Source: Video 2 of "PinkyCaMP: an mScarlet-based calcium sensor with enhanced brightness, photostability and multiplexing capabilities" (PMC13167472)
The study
The authors build PinkyCaMP, a genetically encoded calcium indicator based on the red fluorescent protein mScarlet, and test it in purified protein, cultured cells, brain slices and mice with several imaging methods.

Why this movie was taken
It is part of testing the sensor with a one-photon miniature microscope. Neurons in dorsal hippocampus (CA1) of a mouse express PinkyCaMP from an injected AAV (CaMKII promoter); its red fluorescence rises when calcium rises. A GRIN lens (1 x 4 mm) sits above a hippocampal window with the miniscope (Inscopix nVue 2.0) over it. The matching figure describes an awake, head-fixed mouse. Single greyscale panel, no labels. Videos were cropped, spatially downsampled, filtered and motion corrected; the grey background with brighter and darker spots suggests a processed, possibly ΔF/F, movie, but the caption does not say. Frame rate, duration and scale are not given; about half the frames are duplicates.

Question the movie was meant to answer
What fluorescence signal, if any, can be seen with this sensor through a one-photon miniscope, and how does it vary across the field and over time?

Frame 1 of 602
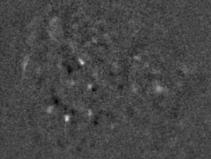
The movie looks down through a GRIN lens into dorsal CA1 of an awake, head-fixed mouse, where the CaMKII promoter should direct PinkyCaMP mainly to pyramidal neurons. When such a neuron fires, voltage-gated channels admit calcium. Calcium binds the sensor's calcium-binding domain, and the resulting shape change brightens its mScarlet-derived chromophore. Pumps and buffers then clear the calcium, so in other recordings each burst appears as a fast rise and slower decay. CA1 pyramidal cells typically fire sparsely, often in bursts, so few should be active at any moment. The experiment asks whether the sensor reports such activity cell by cell through one-photon optics, which also gather blurred light from out-of-focus cells and neuropil.

At the start, only a few compact sites stand out from a nearly even background, several of them clustered in one part of the field. They are probably cell bodies with calcium above their reference level, consistent with sparse firing, but one frame cannot separate a transient from constant brightness. Fainter, broader patches may be deeper cells or neuropil, and the streak near the edge could be a process or vessel border. Dark spots beside some bright ones may be neurons below baseline, or residues of motion or filtering, so they cannot be read as inhibition.

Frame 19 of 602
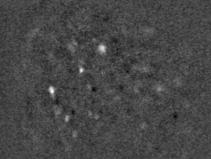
CA1 neurons are turning over which of them carry raised calcium, each on its own schedule. One cell body, at background level at first, brightens within a few frames and stays bright, probably because a burst let calcium in and further spikes or slow sensor decay hold the signal up. The short tail leading from it could be a proximal dendrite. Another site higher in the cluster rises early, then grows brighter and broader, from renewed firing or a close neighbour joining in.

Meanwhile, the elongated site that was bright at the start fades gradually to background, as expected when calcium is cleared, and several others dim too. A separate compact site lights up close to where it was; other sites stay in place, so whole-field movement is unlikely to explain this.

This settles part of the earlier uncertainty: several bright sites are transients. The dark patch beside the elongated site fades along with it, which suits a processing effect but does not prove one.

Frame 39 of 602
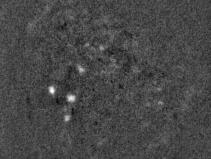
A previously quiet CA1 neuron fires strongly: it is barely above background at first, becomes the brightest cell body within a few frames, holds, then dims more slowly. Calcium probably entered in a burst faster than pumps and buffers could clear it, with slow sensor unbinding perhaps adding to the decay. A thin line brightens with the soma and fades before it, so it is plausibly a dendrite invaded by back-propagating spikes. Thin dendrites generally clear calcium quickly, but their weak signal also sinks into noise sooner.

The line points toward a compact site that brightens only after the soma peaks. This site was already active earlier, so it is more likely another neuron than part of this one, and the order does not show a synaptic connection.

Higher in the cluster, the broad site decays to a small remnant, while the tailed cell stays bright, probably through repeated firing. These opposite time courses strengthen the case for cell-by-cell activity over a shared brightness change.

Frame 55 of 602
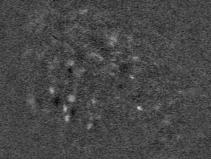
Activity passes to a different set of CA1 neurons. The two cell bodies that dominated before both dim steadily, but neither reaches background, so calcium clearance and sensor unbinding now probably outpace any new entry. The neuron higher in the cluster also falls, to a faint trace.

Meanwhile a site just below the central soma, barely visible at first, rises and holds beside its still-active lower neighbour; it is probably a separate cell, though a dendritic segment is possible. Farther away, a quiet neuron switches on abruptly, brightens further and becomes the sharpest signal in the field, while a site near it fades. Weaker sites join later. The broad patch that slowly emerges is more likely out-of-focus cells or neuropil.

The dark patch between the two fading somata enlarges rather than fading with them. This weakens a simple filtering-halo explanation there; a neuron falling below its reference level is possible, but inhibition remains unproven.

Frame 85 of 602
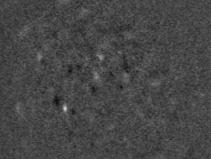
The earlier CA1 ensemble falls silent as two further groups of neurons become active in turn. The tailed cell, central soma and distant sharp neuron sink to traces or background, as calcium clearance would predict. Meanwhile, several compact cells elsewhere brighten abruptly, one strongly, then decay more gradually over a similar period. That overlap may reflect shared input, but one episode could be coincidence.

The site just below the central soma nearly disappears, then surges to become the brightest in the field and stays bright, probably through a fresh burst. The central soma does not rise with it, so this is most likely a separate neuron rather than one of that soma's dendrites. Another cell, faintly active before, brightens at nearly the same time but fades sooner.

The dark patch persists after both flanking somata have dimmed, further weakening a halo explanation. It may mark a cell below its average brightness, since a ΔF/F baseline that includes active periods can make a quiet neuron look dark without active inhibition.

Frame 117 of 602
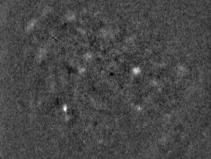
One CA1 neuron keeps its calcium high while a new group switches on around it. The cell just below the central soma brightens further, holds, then dims slightly, so repeated firing probably offsets clearance. Its lower neighbour rises only after this, then weakens sooner, which again suits separate cells. The earlier group decays to background at staggered times.

Several quiet sites then brighten almost together, led by a distant soma that goes from background to strong within a few frames; others join later. This could reflect shared input, but the background turns grainier just beforehand, so brain movement or a focus shift may contribute. The long-active cell stays in place, arguing against a large sideways shift. The streak near the edge also brightens, making a purely static border less likely.

One new site lights up almost where a dark spot had been. This supports reading some dark spots as neurons quieter than their average, though motion could also pair dark with bright.

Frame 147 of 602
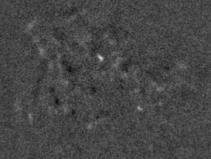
CA1 activity changes hands again. The long-active cell falls sharply, then more slowly to a trace, as expected when firing no longer offsets calcium clearance. The distant soma stays bright a little longer before decaying to near background.

Meanwhile, a faint site between them brightens and grows an apparent tail, while a smaller site in line with it rises and fades on a similar schedule. They may be soma and dendrite of one neuron, though two cells firing together is possible. As they dim, a neighbouring cell switches on abruptly, peaks and begins to decay. Both sites are visible at once, so this is recruitment of another neuron rather than one cell shifting. Their similar elongation could partly reflect GRIN-lens aberration.

The neighbour emerges beside or over a dark spot, again suggesting a cell below its average, but motion cannot be excluded. The dark patch beside the long-active cell persists as that cell fades, arguing against a simple halo there.

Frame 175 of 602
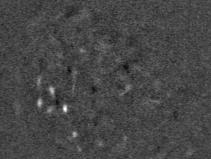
CA1 recruits new neurons in steps while the previously active cell falls silent. That cell declines smoothly to background, a decay much slower than its abrupt onset, as expected for calcium clearance plus sensor unbinding. Meanwhile a distant soma rises from background, peaks and holds; a smaller neighbour follows it, and both then dim. An elongated cell near the field's edge switches on next and stays bright, probably through repeated firing, with a weaker site above it joining later.

At the end, two somata flanking the persistent dark patch surge almost together, one from background and the other from a faint trace. They may share input, and may be earlier participants firing again. One lights up where a small dark spot had been, again suiting a neuron below its average, while the dark patch between them remains.

Thin, curved segments also brighten and persist away from these somata. They are plausibly dendrites or axons of active cells, perhaps with out-of-focus somata, though vessel edges or motion cannot be excluded.

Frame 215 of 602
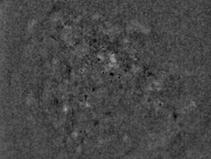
The CA1 ensemble around the dark patch quietens, and only modest activity replaces it. Its brightest soma drops steeply and then lingers as a dim spot to the end, while its three neighbours fade at staggered times. Each cell therefore seems to clear calcium on its own schedule, perhaps with a little residual firing in the brightest.

Meanwhile, one of the thin segments seen earlier gains a rounded, brighter end, supporting a soma with its dendrite over a vessel edge. The line fades before the soma, as the dendrite in an earlier episode did. This soma lies between two dark spots. The larger, a second dark patch higher in the cluster, was dark before the soma lit and is partly covered by its glow, so it is not that cell's halo. The smaller was faintly dark beforehand but deepens while the soma is bright, so filtering or slight motion may add to it.

On the far side of the field, a few small cells light up in turn, weakly, and fade.

At the end, a grainy cluster of tightly paired bright and dark specks appears abruptly. Brain movement or a focus shift explains this better than many neurons firing, although one brighter spot within it could be a neuron.

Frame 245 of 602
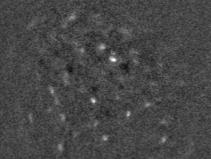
CA1 first settles out of the disturbance, then builds a new active ensemble in steps. The grain and broad patches dissolve towards an even field, which fits brain movement or a focus shift, but one compact spot inside the cluster does not vanish with them. It fades gradually to a faint trace, so it was probably a real neuron.

That same neuron then surges within a few frames, together with a second, well-separated one lower down that had been creeping up from background. Both stay bright, the lower one dimming slightly by the end, so further spikes or slow sensor decay probably sustain them. Smaller cells around the field join at staggered times, many within a short span. Shared input is possible, and the mouse may have changed its behaviour, but behaviour is not visible here.

The segmented line appearing late starts at the tailed cell, which is firing again, and runs onto the long-dark patch beside it, which brightens for the first time. It may be that cell's dendrite, or a second neuron lying in the patch. The dark patch beside the upper neuron is present before that neuron surges, and the dark spot above the lower neuron was also dark before its cell rose; it pales and darkens again. Neither is simply a halo of its bright neighbour.

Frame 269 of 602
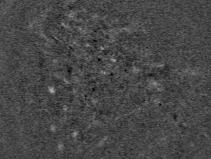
The CA1 ensemble falls silent at staggered times. The upper neuron dims quickly at first and then leaves a persistent trace, while the lower one reaches near background sooner, as expected if calcium clearance and sensor unbinding outpace new entry at different rates in each cell. The smaller distant cells decay too.

The tailed cell, one of the first to fire in the movie, now keeps its calcium high. The segmented line brightens into two spots: the upper is this cell and stays compact and bright, dimming only slowly, while the lower lies exactly on the long-dark patch beside it, fades to a thin tail and disappears. The lower spot could be the tailed cell's dendrite, but its match to the patch makes a second, usually quiet neuron at least as likely. Two quiet sites below switch on in turn, so some recruitment continues.

The dark patch beside the upper neuron and the dark spot above the lower one vanish within a few frames of each other, while both cells are still active, and the second darkens again by the end. A halo would fade with its cell, so it fits poorly; such a joint change suits a shift in focus or background better than two neurons returning separately to their averages. By the end, fine paired specks roughen the field again, better explained by brain movement than firing.

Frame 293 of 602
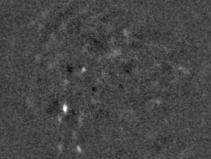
CA1 shifts from weak, scattered activity to a small ensemble led by one strongly firing neuron. The fine paired specks largely clear early, as expected once brain movement subsides. Broad patches outlast them, perhaps from out-of-focus cells or neuropil. The tailed cell finally fades to near background, and the patch beside it turns dark again. A pair of small cells toward the centre brightens, lasts a while and decays; one is the lower neuron of the previous ensemble, firing again more weakly.

A faint streak beside the higher dark patch, the one that has stayed dark since the start, then gains a compact soma at its upper end, and the streak fades as the soma holds. A dendrite clearing sooner than its soma would explain this. The streak runs where a line led to a different soma in an earlier episode, though, so a process of another cell crossing here is also possible. The dark patch was there first, so it is not this cell's halo.

Late on, the long-active neuron just below the site of the central soma surges again within a few frames to become the brightest in the field, and stays so, probably through a strong burst. Several weaker cells below it brighten around the same time, some just before, so shared input is possible but one neuron does not evidently drive the others.

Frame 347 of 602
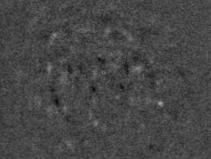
CA1's leading neuron slowly winds down while other cells fire briefly around it. Its signal falls over most of the interval to a trace, far more gradually than it rose, so clearance and sensor unbinding probably outpace waning calcium entry.

Midway, several neurons near the higher, persistent dark patch brighten almost together and soon fade. A lower soma surges from background with them, but decays more slowly, probably after a larger burst. Shared input is plausible. The leading neuron neither moves nor brightens, arguing against a large sideways shift, though grain passes as the group begins, so a small focus change remains possible.

The soma beside the persistent dark patch fades, gives way to a dark spot at nearly the same place, then brightens again. This strengthens the idea that some dark spots are neurons below their average, without proving inhibition. The original dark patch, between the tailed cell and the leading neuron, gives similar evidence: it brightens weakly while the tailed cell is silent, then turns dark again as the leading neuron fades. A separate neuron in that patch explains this better than the tailed cell's dendrite or a halo.

Late on, a distant soma brightens with a thin line that vanishes first, again suggesting a dendrite.

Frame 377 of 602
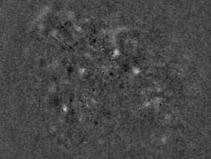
CA1 passes activity through a brief central group to a more dispersed ensemble. Three small sites near the centre brighten together and persist briefly; one lies almost exactly where there was a dark spot, again suiting a neuron that had been below its average. Below them, a soma surges from background beside an existing dark patch and then declines, as expected once clearance and sensor unbinding outpace calcium entry.

Coarse grain then spreads across the upper field, probably from brain movement or a focus shift, and hides the small sites, so their decay cannot be timed. Through it, the soma beside the persistent dark patch brightens and stays in place, the tailed cell fires weakly and briefly, and a distant soma that had been dim for some time strengthens. The former leading neuron, low in the field, fires again, and a cell near the centre top switches on; both remain bright, probably through repeated spikes. A process-like line extends from the upper one, but a broad glow preceded it, so overlapping neuropil is possible.

Another distant soma, the one seen earlier with a thin line, fades while a hooked line beside it strengthens, making the single soma-and-dendrite reading less certain; another cell's process may contribute.

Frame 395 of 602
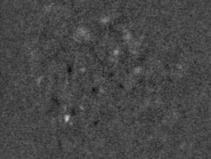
CA1 hands activity from a spread-out trio of neurons to a single cell low in the field. The coarse grain clears first, as expected once brain movement settles, and three somata across the middle stand out at fixed positions. They hold for a while, then dim over a similar period to traces, so calcium clearance and sensor unbinding probably outpace waning entry. Their overlap allows shared input but does not prove it.

Meanwhile, the former leading neuron weakens and the site just below it rises from background to become the brightest in the field. This is the lower neighbour that was active at the start of the movie, at the same place, so it is a second neuron firing again rather than the first one shifting; both are briefly visible together and the trio stays put.

The line above the top soma disappears while that soma remains bright, which suits a dendrite, though movement may have contributed. The edge streak strengthens after the grain clears, then fades, so movement alone explains it poorly. One dark spot persists as its bright neighbour fades, again arguing against a halo. Broad patches emerging late are probably out-of-focus cells or neuropil.

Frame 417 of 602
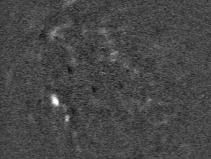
CA1 recruits a quiet neuron into the strongest activity in the field. Its site is the original dark patch beside the tailed cell, which has brightened only weakly before. It darkens further at first, then becomes a bright soma within a few frames and is brighter and broader by the end, probably through a burst driving calcium in faster than it is cleared. The tailed cell stays silent meanwhile, so this is a second neuron. It is the clearest sign yet that some dark spots are neurons below their average signal, though not that they were inhibited. Coarse grain, probably from brain movement, appears just before, but the low soma and other dark spots keep their positions, arguing against a large shift.

The low soma dims, brightens again and then weakens, which suits a smaller renewed burst. Faint spots above and below it join in; the one above is at the former leading neuron and those below are at sites that have lit on their own before, so neighbouring cells are more likely than segments of its dendrite.

Two distant small sites switch on early and fade. The curved strands that appear at the end could be processes or vessel borders, and with the background now streaked, movement cannot be excluded.

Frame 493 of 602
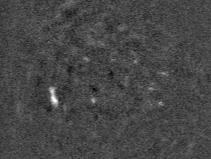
CA1's strongest neuron goes through two separate activity episodes, so the same cell is re-engaged rather than simply replaced. Its soma brightens further at first, then falls to a faint streak as calcium clearance and sensor unbinding outpace entry. It later surges again at the same place within a few frames, probably through a new burst.

Both times, a segment just above it lights up after the soma is already bright, about 10 frames later in the first episode and nearly 20 in the second. A back-propagating spike should reach a dendrite almost at once, so these long, unequal lags argue against one cell. The segment also sits exactly at the tailed cell, which fired repeatedly while this soma's site was dark. It is therefore a neighbouring neuron, and the two may share input or excite each other, though the order does not show a connection.

A small site toward the centre, the lower of the two neurons that once surged together, is active in both episodes and fades between them, which suits shared input. The dark spot above it persists while it is off, so it is not that cell's halo.

Between the episodes, a soma beside the persistent dark patch fires sharply, then decays. The low soma falls silent apart from a brief weak return, and a few distant sites join late.

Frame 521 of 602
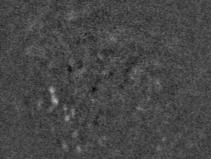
CA1's dominant neuron winds down while weak activity spreads through a looser group of cells low in the field. The strong soma dims gradually as calcium clearance and sensor unbinding probably outpace entry. The tailed cell just above it declines less steeply, so the pair ends as two nearly matched spots, as expected of two neurons with separate time courses. The small central site they had been active with fades sooner, and the dark spot above it remains, so shared input, if any, did not give them a shared decay.

Several quiet sites below then brighten in steps. The first is already fading as others, nearer the dominant pair, join. Two of these are the former leading neuron and its lower neighbour, firing again weakly. A burst of grain, probably brain movement, passes midway, but some of these sites precede it and several outlast it, so firing explains them better.

Near the centre, a compact site gives way to an oblique streak that outlasts it. This reverses the earlier soma-and-dendrite order, so the streak may belong to another cell, or reflect a focus shift.

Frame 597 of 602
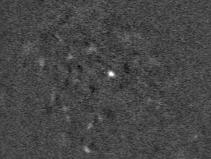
CA1 keeps rotating activity among neurons, and one last cell ends up dominant. The paired neurons low in the field clear to background early. The lower one later brightens to moderate strength while the tailed cell above it barely rises, as expected of two separate cells.

Meanwhile, a faint site nearby and a distant soma sharpen together and then dim, while a third neuron rises as they fade, so recruitment is staggered. The nearby one lies on a spot that was dark through much of the movie. Grain then streaks the field, probably from brain movement, and may hide weak cells. A soma beside the persistent dark patch still lights up briefly, partly over a smaller dark spot that is visible again afterwards. This suits a neuron returning below its average, though their centres do not match exactly. The former leading neuron also fires once more and fades.

Finally, a soma that had brightened faintly and dropped back surges to the brightest in the field while most others are weak. It too lies exactly on a spot that was dark earlier, so it is another neuron seen dark when quiet. Dark spots elsewhere hold their positions, so a strong burst explains it better than a large shift.

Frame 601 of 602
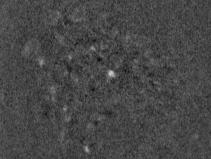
CA1's last dominant neuron begins to wind down while most of its neighbours change little. Its soma dims in two steps at a fixed position but is still the brightest in the field at the end, as expected if the burst has passed and calcium clearance with sensor unbinding now outpaces entry. The decline is too short to measure a decay, and a shift in focus could add to it because the grain changes texture at the same time. The soma at the lower border of the field stays active, probably through continued spikes or slow decay, while a weaker cell above it fades. Changes among the faintest sites are no larger than the grain and cannot be read as firing.

Across the movie, PinkyCaMP reports discrete transients in many separate neurons on staggered schedules, several of them firing repeatedly, over diffuse out-of-focus signal. That fits sparse, rotating CA1 activity, although spikes were not recorded here. Some dark spots proved to hold neurons that later fired; others stayed dark throughout and remain unexplained.

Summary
In CA1, firing admits calcium, PinkyCaMP binds it and brightens, and fluorescence falls as calcium is cleared and the sensor unbinds. Times are frame numbers, as the frame rate is unknown and half the frames are duplicates. Early on (1–55), a few compact, probable somata brighten and dim on separate schedules, among them a tailed cell and a central soma with a dark patch between them. The cell below the central soma then dominates (85–117), falls to a trace by 147, and fires again at 175, from 289 to 330, at 377 and at 581. Two neurons surge together by 237 and fade by 269, as the tailed cell re-fires. After a dispersed trio (387), activity narrows to one low soma (395). The dark patch then becomes the strongest cell by 417 and is active in two episodes by 493, each time followed by the tailed cell. A last soma surges by 595 and is dimming, though still brightest, at 601. Among large transients, rises typically take about 8 frames (20–80%) and decays about 26. Grain, for example around 217, 371 and 565, roughens even a cell-free corner, so it is not firing; it probably marks registration after brain movement.

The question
The movie partly answers it. Discrete, soma-sized PinkyCaMP transients are clear through the miniscope: sites rise from background, stay in place and decay while others remain steady or rise (19–55, 117–147, 395–493). Active sites are scattered over much of the field but sparse: of about 60 sites that clearly light up at some point, about 8 are active on average (3 to 16), and over half light up more than once. Two-photon work in head-restrained mice likewise finds CA1 cells that are active, sparsely active or entirely silent [PMC12167973]. Broader, weaker patches probably come from out-of-focus cells or neuropil. Movement, filtering and the probable ΔF/F scaling limit the reading of weak and dark sites. Without spike recordings, a time base or a control, the movie cannot give sensitivity, true kinetics or the fraction of firing missed.

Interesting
1. Some dark spots mark neurons that fire at other times. Of ten spots dark for much of the movie, three become strong somata at matching positions (by 417, 537 and 595), while five never brighten clearly. The first three may be cells below a baseline inflated by their own activity; I am confident of their identity, but inhibition is unproven. The others could be cells active only outside this excerpt, or static residue. Raw fluorescence with a low-percentile baseline would separate these.

2. Separated neurons sometimes switch on together. The strongest clustering is at 241–247, when about ten sites start within ten frames. This is borderline against shuffled onsets (p 0.04 to 0.17, depending on how sites are picked), and the near-coincidences around 171 and 317 are no more than chance would give. Shared input is possible with low confidence; field-potential and behaviour recordings would test it.

3. The strongest late soma and the spot just above it look like soma and dendrite but are two neurons. The upper spot is the tailed cell, which fired at 7–65 and 169–191 while the lower site was dark, and the lower fires with little from the upper at 411–419 and 561. Confidence is high. They brighten in the same order twice, with unequal lags of about 10 and 18 frames, so shared input or a connection is possible but untested; longer recordings would show whether the order repeats.

